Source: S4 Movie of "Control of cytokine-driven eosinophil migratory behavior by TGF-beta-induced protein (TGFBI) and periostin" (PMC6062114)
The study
The authors purify eosinophils from the blood of human donors with allergy, with or without mild asthma, stimulate them with IL-5 family cytokines, and study how they interact with surfaces coated with either of two related extracellular matrix proteins, TGFBI and periostin.

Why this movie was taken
It is one of four movies comparing the two proteins, each coated on glass at 5 or 10 μg/ml. Here the glass is coated with recombinant human TGFBI at 10 μg/ml and then blocked with serum. The cells are in medium with 10% fetal bovine serum and 50 ng/ml IL-5. Imaging is single-panel differential interference contrast (DIC) with a 63x oil objective; there is no fluorescent marker, and the grey relief shows cell shape and internal texture. Videos were taken at 1 frame per second for 5 min; this one lies within 20-35 min after IL-5 addition (exact start not given). No clock is printed. Scale bar 25 µm.

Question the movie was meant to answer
What shapes do IL-5-treated eosinophils have on this coating, and do they move or change shape, and if so how?

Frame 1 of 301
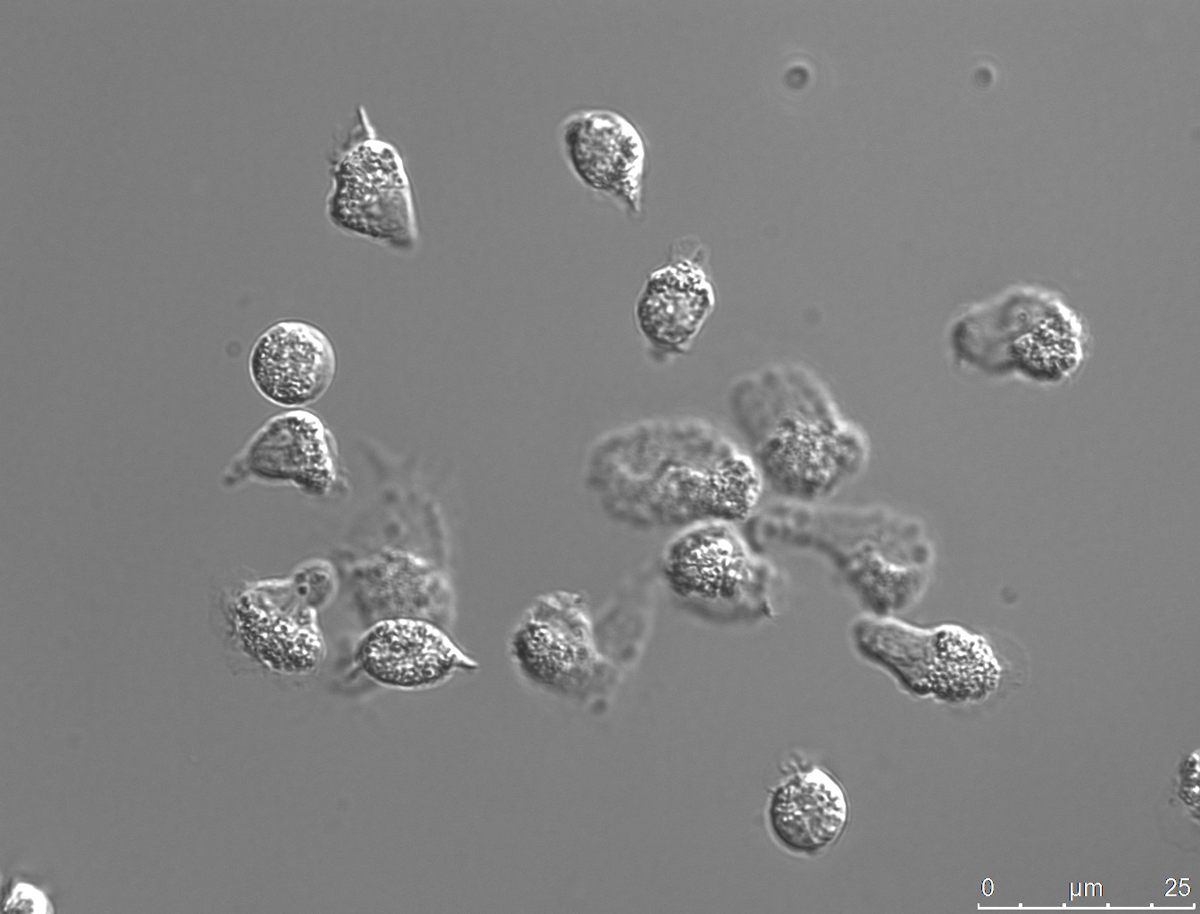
These are human blood eosinophils, granule-packed leukocytes roughly 10 µm across when round, exposed to IL-5 on TGFBI-coated glass. In other work, IL-5 signals through its receptor and JAK/STAT and related kinases, drives integrin αMβ2 into its high-activity state (PMC5466952), and reorganises actin and microtubules (PMC7910834); αMβ2 also mediates eosinophil adhesion to periostin, TGFBI's relative (PMC5466952). Adhesion then lets actin polymerisation push a lamella forward while myosin contraction retracts the rear. The experiment asks whether TGFBI supports this, and whether attached cells crawl or only reshape.

After at least 20 minutes of IL-5, the population is activated but not uniform. One cell remains a smooth sphere whose granules fill all but a thin clear rim, so it has no obvious front and is probably barely attached. Several have compact bodies with a pointed tail or ruffled tuft, suggesting early polarisation or local tethering. Others, especially in the central cluster, are elongated to about 20 µm, with granules crowded at one end and a flatter, granule-poor region at the other. That region could be a spread lamella or, in some cells, the nucleus-containing end, or nucleopod, known from IL-5-polarised eosinophils (PMC7910834); DIC alone does not settle it. The flattest cells are blurred, probably because they lie below the focal plane, against the glass. A thin veil fringes the granular end of one elongated cell, hinting at a leading edge, but one frame cannot show movement.

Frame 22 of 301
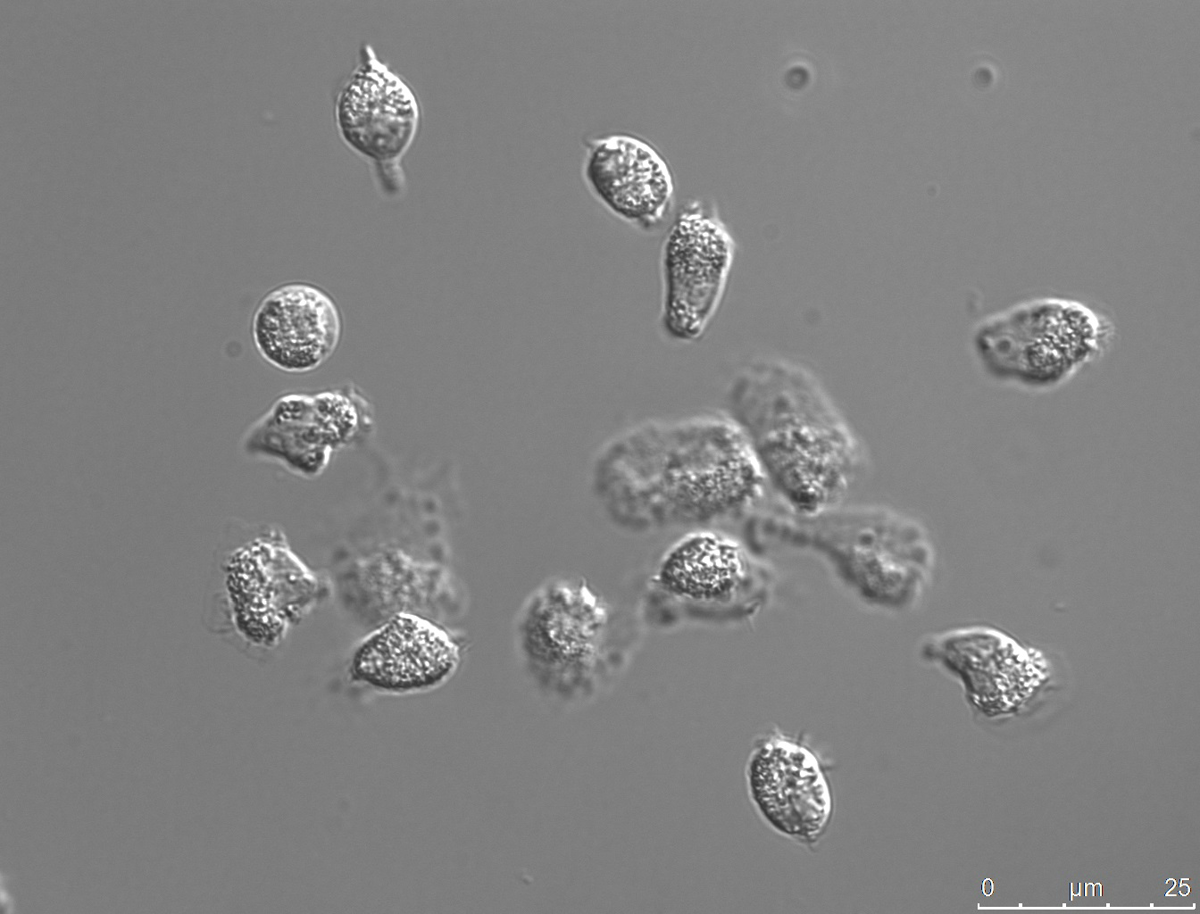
Several eosinophils are crawling on TGFBI, and fast: in about 21 s the upper-left cell advances roughly 7 µm, near 20 µm/min. Its pointed, ruffled, granule-rich end leads while its clear rear narrows to a stalk and is drawn in, consistent with actin-driven protrusion ahead and myosin-driven squeezing behind. The veiled cell right of the cluster likewise follows its veil and pulls in its narrow granule-poor end, and the ruffled cell above the cluster lengthens as it advances tuft-first.

This corrects two earlier readings: in these crawlers the granule-poor region trails, so it is probably not a spread lamella (perhaps the nuclear end), and a pointed tip can be the front rather than a tail.

The flat cells of the central cluster reshape only slightly in place; stronger adhesion may hold them. The sphere shifts about 4 µm without polarising, so it is probably loosely attached and drifting or nudged rather than crawling. Motility therefore tracks with polarity, not simply with spreading.

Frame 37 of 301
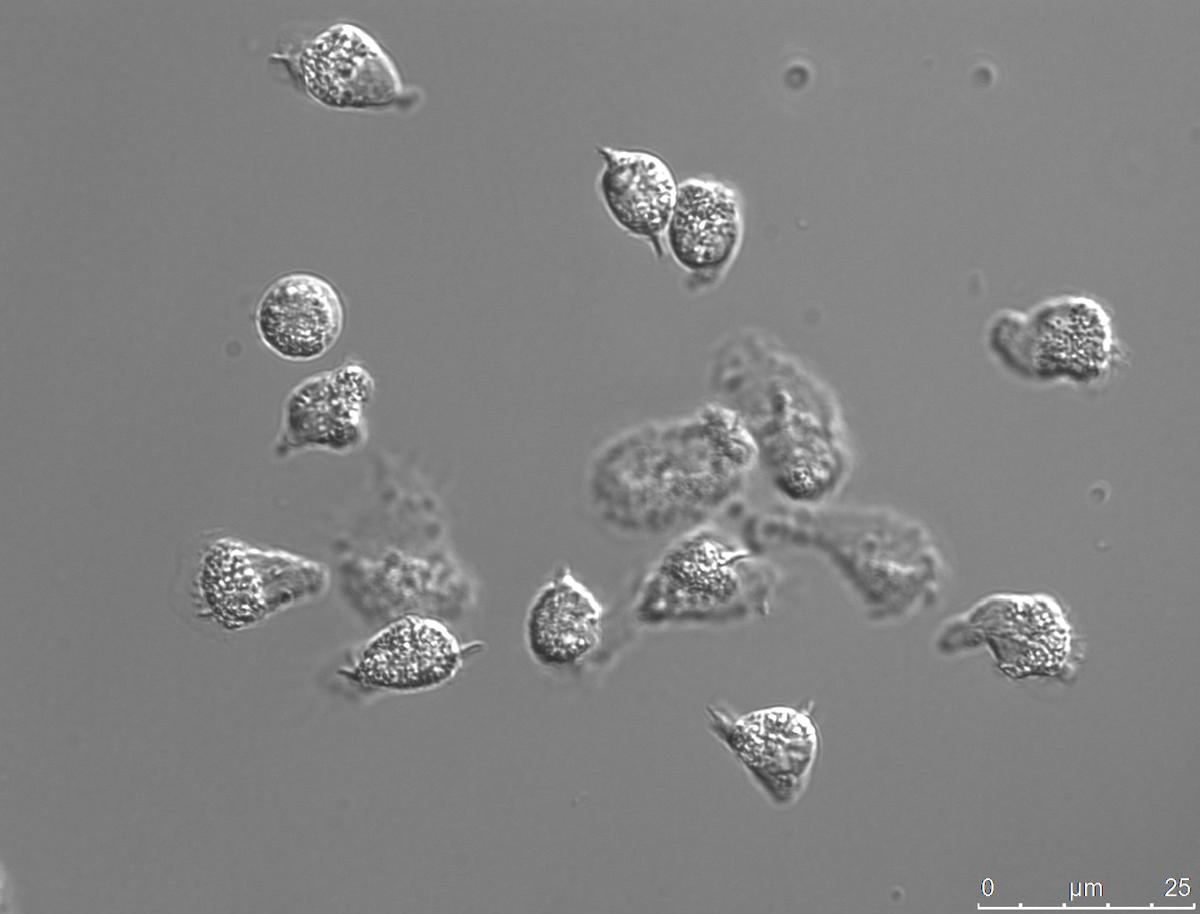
The crawling eosinophils keep their front-to-rear axis while steering it. Over 15 s the upper-left cell travels about 6 µm (roughly 25 µm/min) and swings its ruffled front to one side, dragging its stalk round behind it. The lowermost cell advances with two spiky projections at its front, the second growing out within seconds, so actin assembly is probably shifting between competing sites.

Contraction shows as well. The elongated cell above the cluster, which was lengthening earlier, now draws in its rear faster than its front advances, becoming compact against its neighbour. The far-right cell pinches between its granular front and clear rear lobe, and the far-left cell straightens into a veiled, granule-rich front with a smooth trailing end. Myosin squeezing and rear detachment would explain these.

A blurred, spread cell left of the cluster gathers into a sharp, compact body, so flattening can reverse quickly. The cluster ruffles and shifts slightly; the sphere stays unpolarised.

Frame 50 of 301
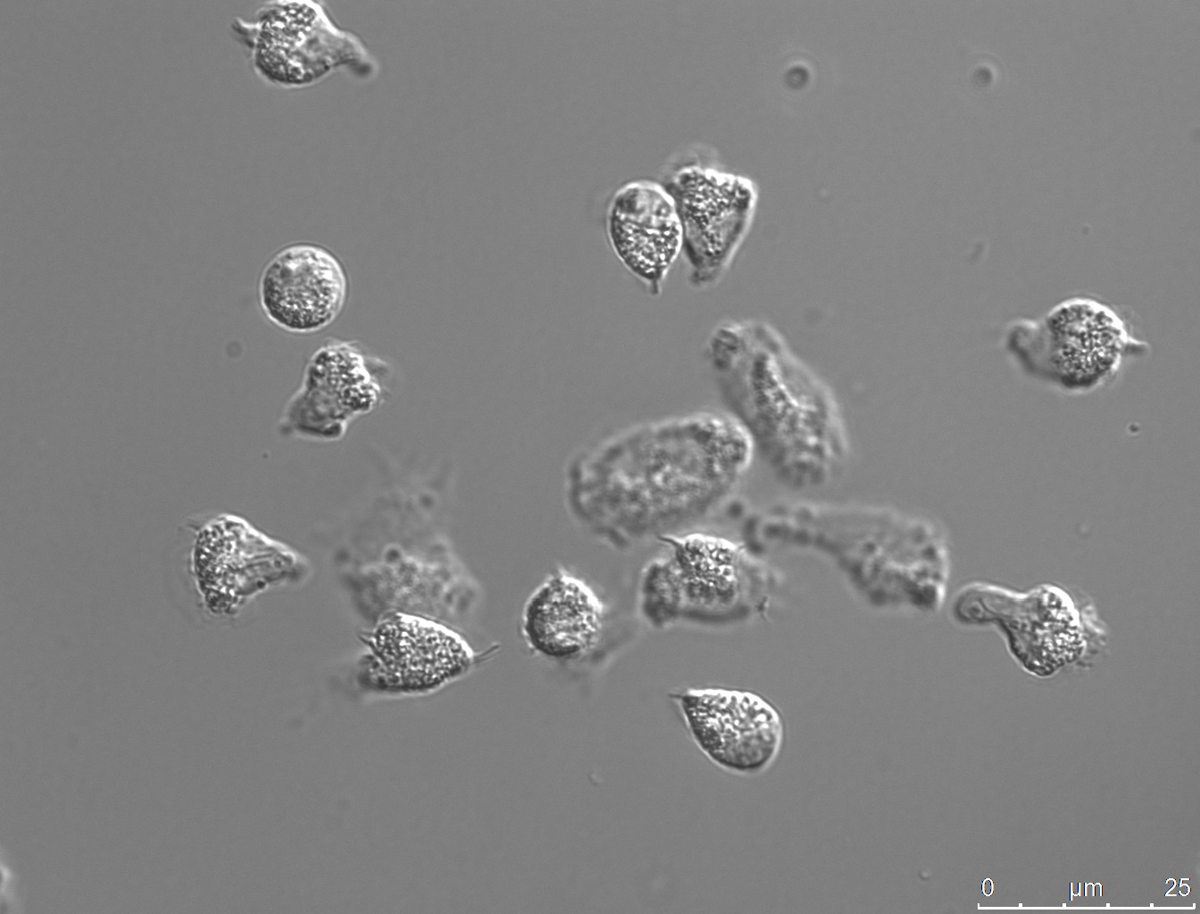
The eosinophils are resolving competing fronts into single ones, and crawling follows the winner. The lowermost cell loses one of its two spikes within about 10 s, draws in its tail and moves about 5 µm behind the surviving spike as a smooth teardrop. Above the cluster, the left cell, pointed at both ends, loses its upper point and shifts toward the lower one; granules fill that leading half, while the clear, lobed area behind is probably the nucleus. Its compact neighbour buds a small knob, then spreads a veiled front in the opposite direction. Actin assembly probably concentrates at one site while contraction withdraws the others.

The far-right cell replaces its frilled front with a spike, so front shape is also changeable. The upper-left cell still crawls at nearly 30 µm/min.

The sphere moves about 3 µm, mostly once the crawler below extends toward it, favouring passive nudging. The flat cluster cells reshape more slowly, one edge advancing roughly 2 µm.

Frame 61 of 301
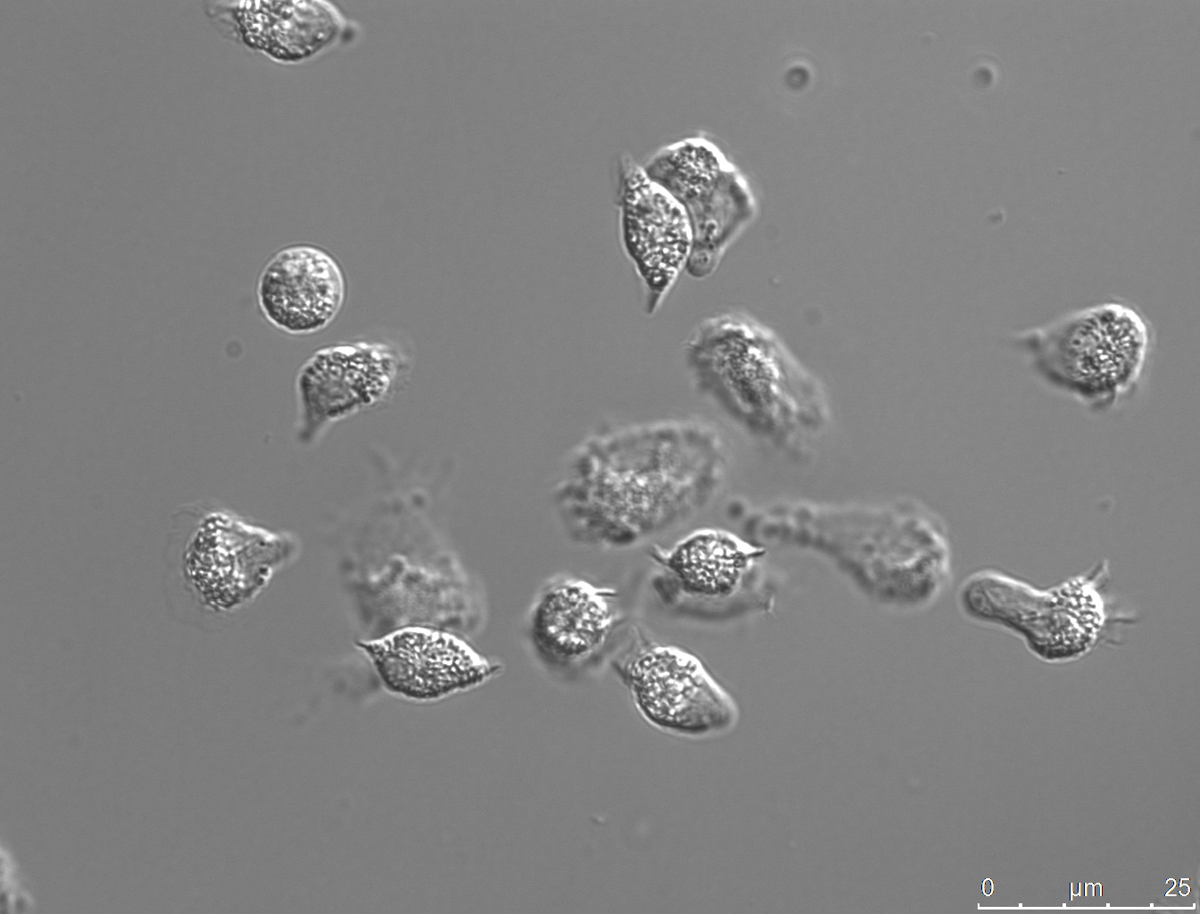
The eosinophils keep switching between committed crawling and stalled, two-ended shapes. The lowermost cell commits: it swings its spike round, broadens it into a ragged front and travels about 7-8 µm in 11 s (roughly 40 µm/min), its smooth, granule-poor end trailing. The spindle at lower left does the opposite, holding two opposed points with little net movement, probably because two protrusive sites pull against each other.

Above the cluster, the left cell regrows an upper projection, so my earlier reading that it had settled on one front was premature. Its neighbour shifts granules into its new front, leaving a clear region and rounded tail behind, so granules follow polarity within seconds. The far-right cell withdraws its spike and becomes rounder in front, while the crawler nearer the cluster replaces its veil with spikes.

The flat cells are less fixed than I suggested. The upper one retracts its lower edge about 4 µm and gathers granules at the opposite, slightly advancing end, and the larger one beside it moves its granules from one end toward the other without leaving its place. The sphere barely moves as the neighbouring crawler turns away, consistent with passive nudging earlier.

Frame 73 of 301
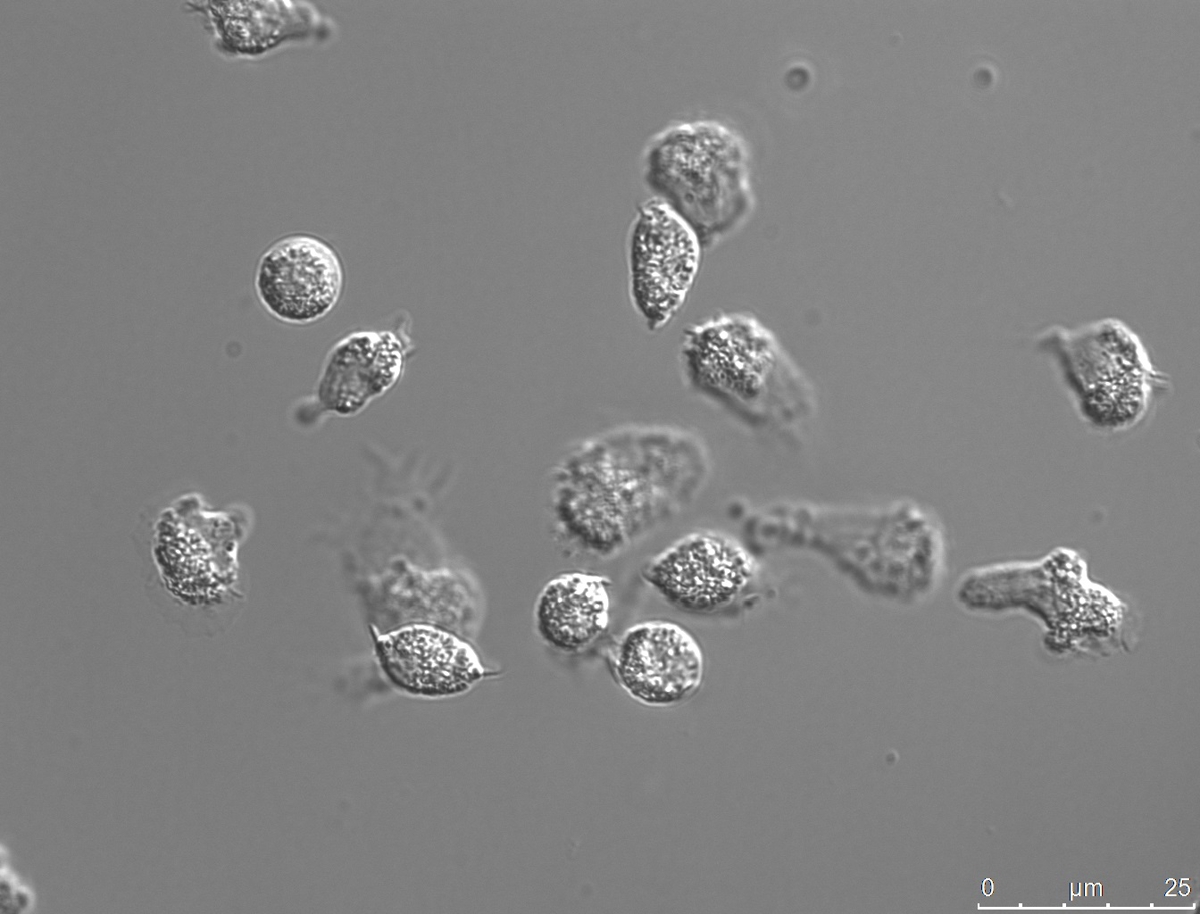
Contraction outruns protrusion in several eosinophils, so shape changes more than position. The lowermost crawler stalls: its smooth rear comes in about 7 µm while its front barely advances, leaving a near-sphere with a small tuft. Its commitment to one front was therefore brief, and a rounded cell need not be unactivated. The spindle above the cluster withdraws its upper projection and shifts about 4 µm down, mostly by rear retraction.

The far-left cell balances the two, advancing its veiled, granule-rich front about 4 µm as its tail shortens into a crescent-shaped body. The crawler right of the cluster splits its front into two lobes and stalls with its rear in place, probably because actin assembly is again divided.

Attachment also seems reversible. The spindle's neighbour blurs and its granules spread, probably as it flattens onto TGFBI, while the upper flat cell sharpens, crowding granules into a spiky end with a clear tail. The true sphere stays unpolarised.

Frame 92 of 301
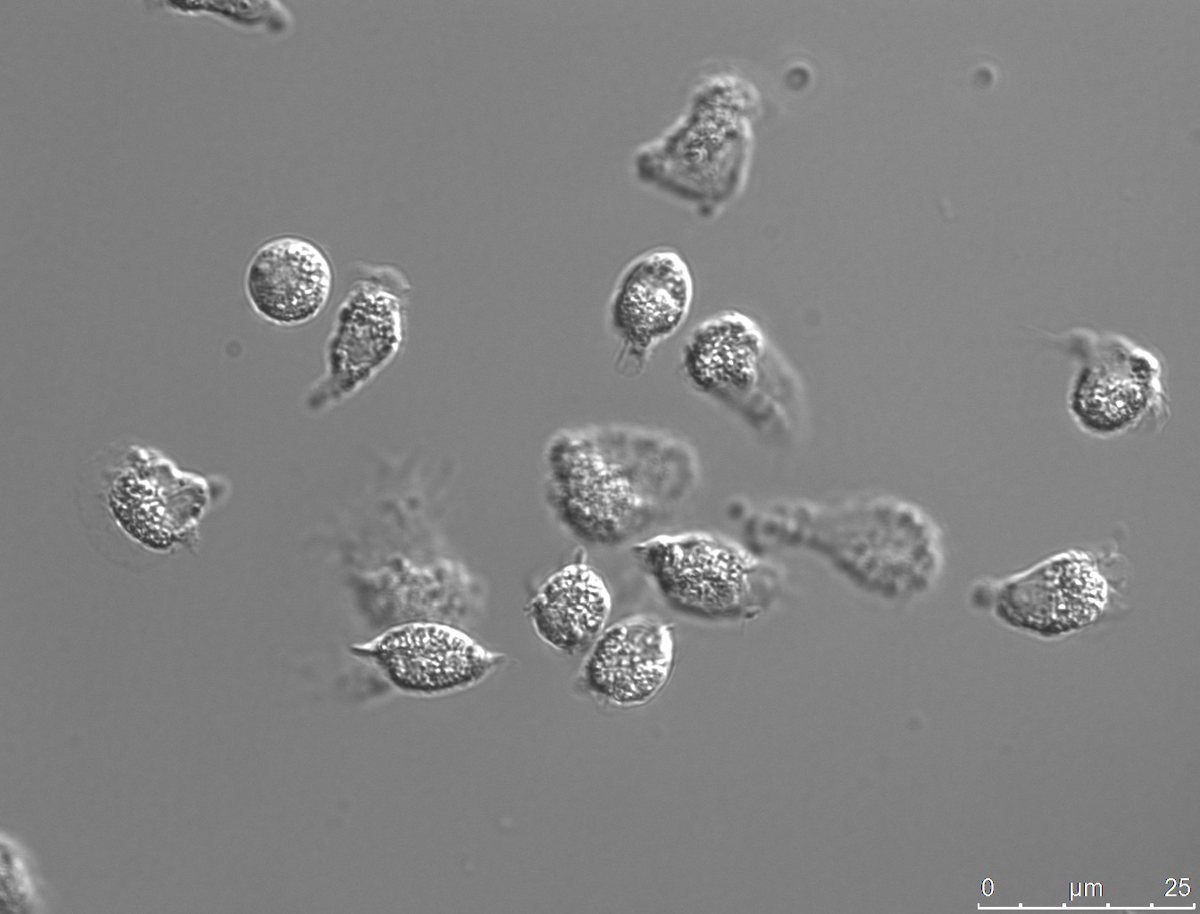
The eosinophils show how a crawling cycle is assembled: protrusion first, cell contents next, rear last. In the crawler below the sphere, a thin, granule-free veil extends first; granules then push through a narrow waist into it, and the cell ends stretched, its front about 6 µm ahead and its tail only about 2 µm. Actin assembly probably builds the veil, and contraction probably squeezes cytoplasm forward. The far-left cell keeps both ends coupled, travelling about 7-8 µm (roughly 24 µm/min) behind its veil.

The split-front crawler right of the cluster resorbs one lobe and shortens into a pear with a single frilled front, which fits competition between fronts. The lower-left spindle remains undecided: its opposed spikes align and lengthen, with no net movement.

Above the cluster, the spindle and its blurred neighbour separate in opposite directions, each by about 5 µm. The neighbour narrows into a granule-rich leading end with a broad trailing base, so its flattening was not a lasting arrest. The sphere shifts only about 1 µm and remains unpolarised.

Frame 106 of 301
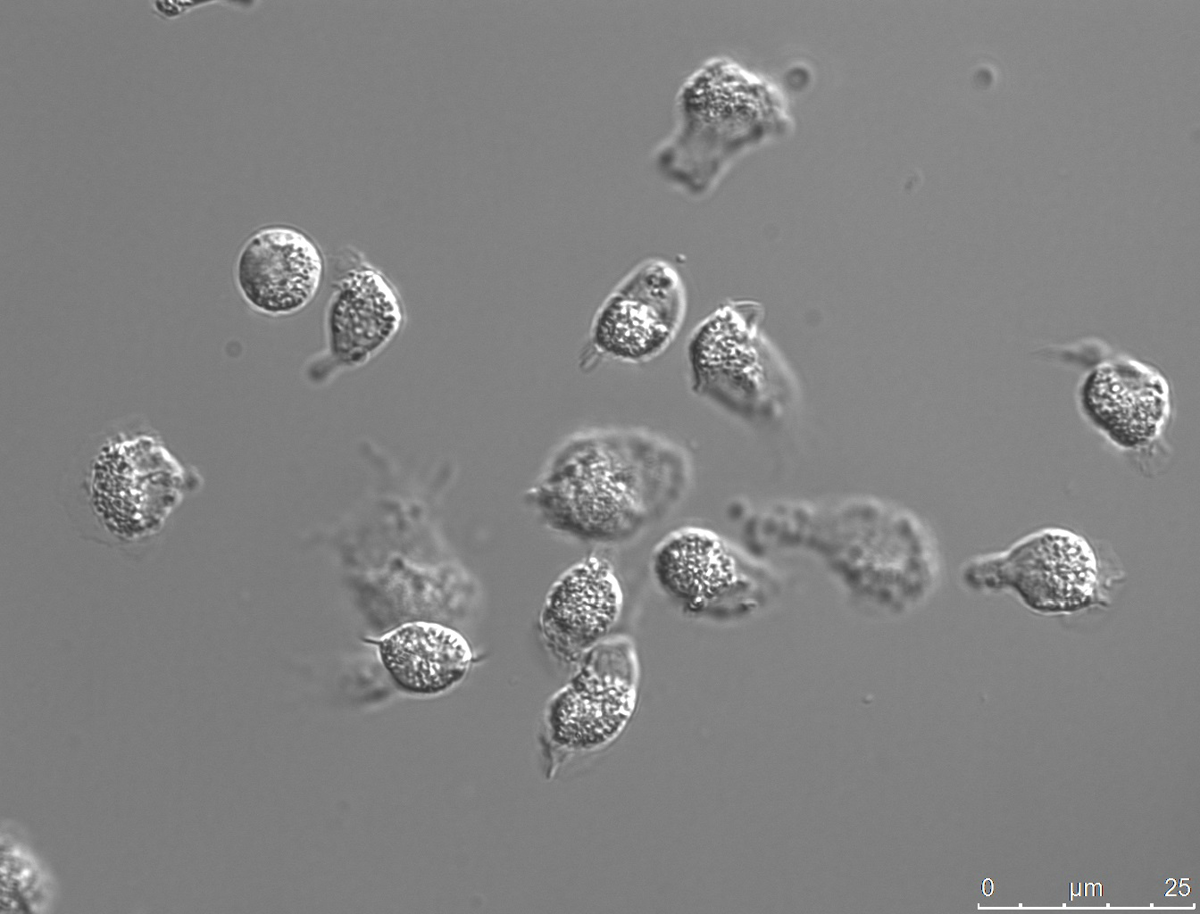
Resting-looking eosinophils are polarising within seconds, and their granules sort toward the protruding end. In the rounded pair below the central cluster, the lower cell first puts out a thin ruffle, then elongates. Granules fill its forward half, leaving a clear, probably nucleus-containing lobe behind. Its body advances about 6 µm in 14 s (roughly 27 µm/min). Above the cluster, the spindle packs granules toward its tufted end but barely moves, so internal polarity can form without immediate travel.

Other cells are in later phases. The uppermost cell broadens its granule-rich front through a waist as its base narrows, consistent with contraction driving contents forward. The stretched crawler below the sphere draws in its tail by about 3-4 µm, completing the sequence I described. The far-left crawler slows to about 10 µm/min.

The lower-left spindle shortens its right end and rounds up without moving, so its earlier lengthening was transient. The sphere shifts only about 1.5 µm and keeps its round outline, but a granule-poor patch has appeared on the side it moves toward. That is the reverse of the crawlers, so it may reflect slow rotation or internal sorting rather than a crawling axis.

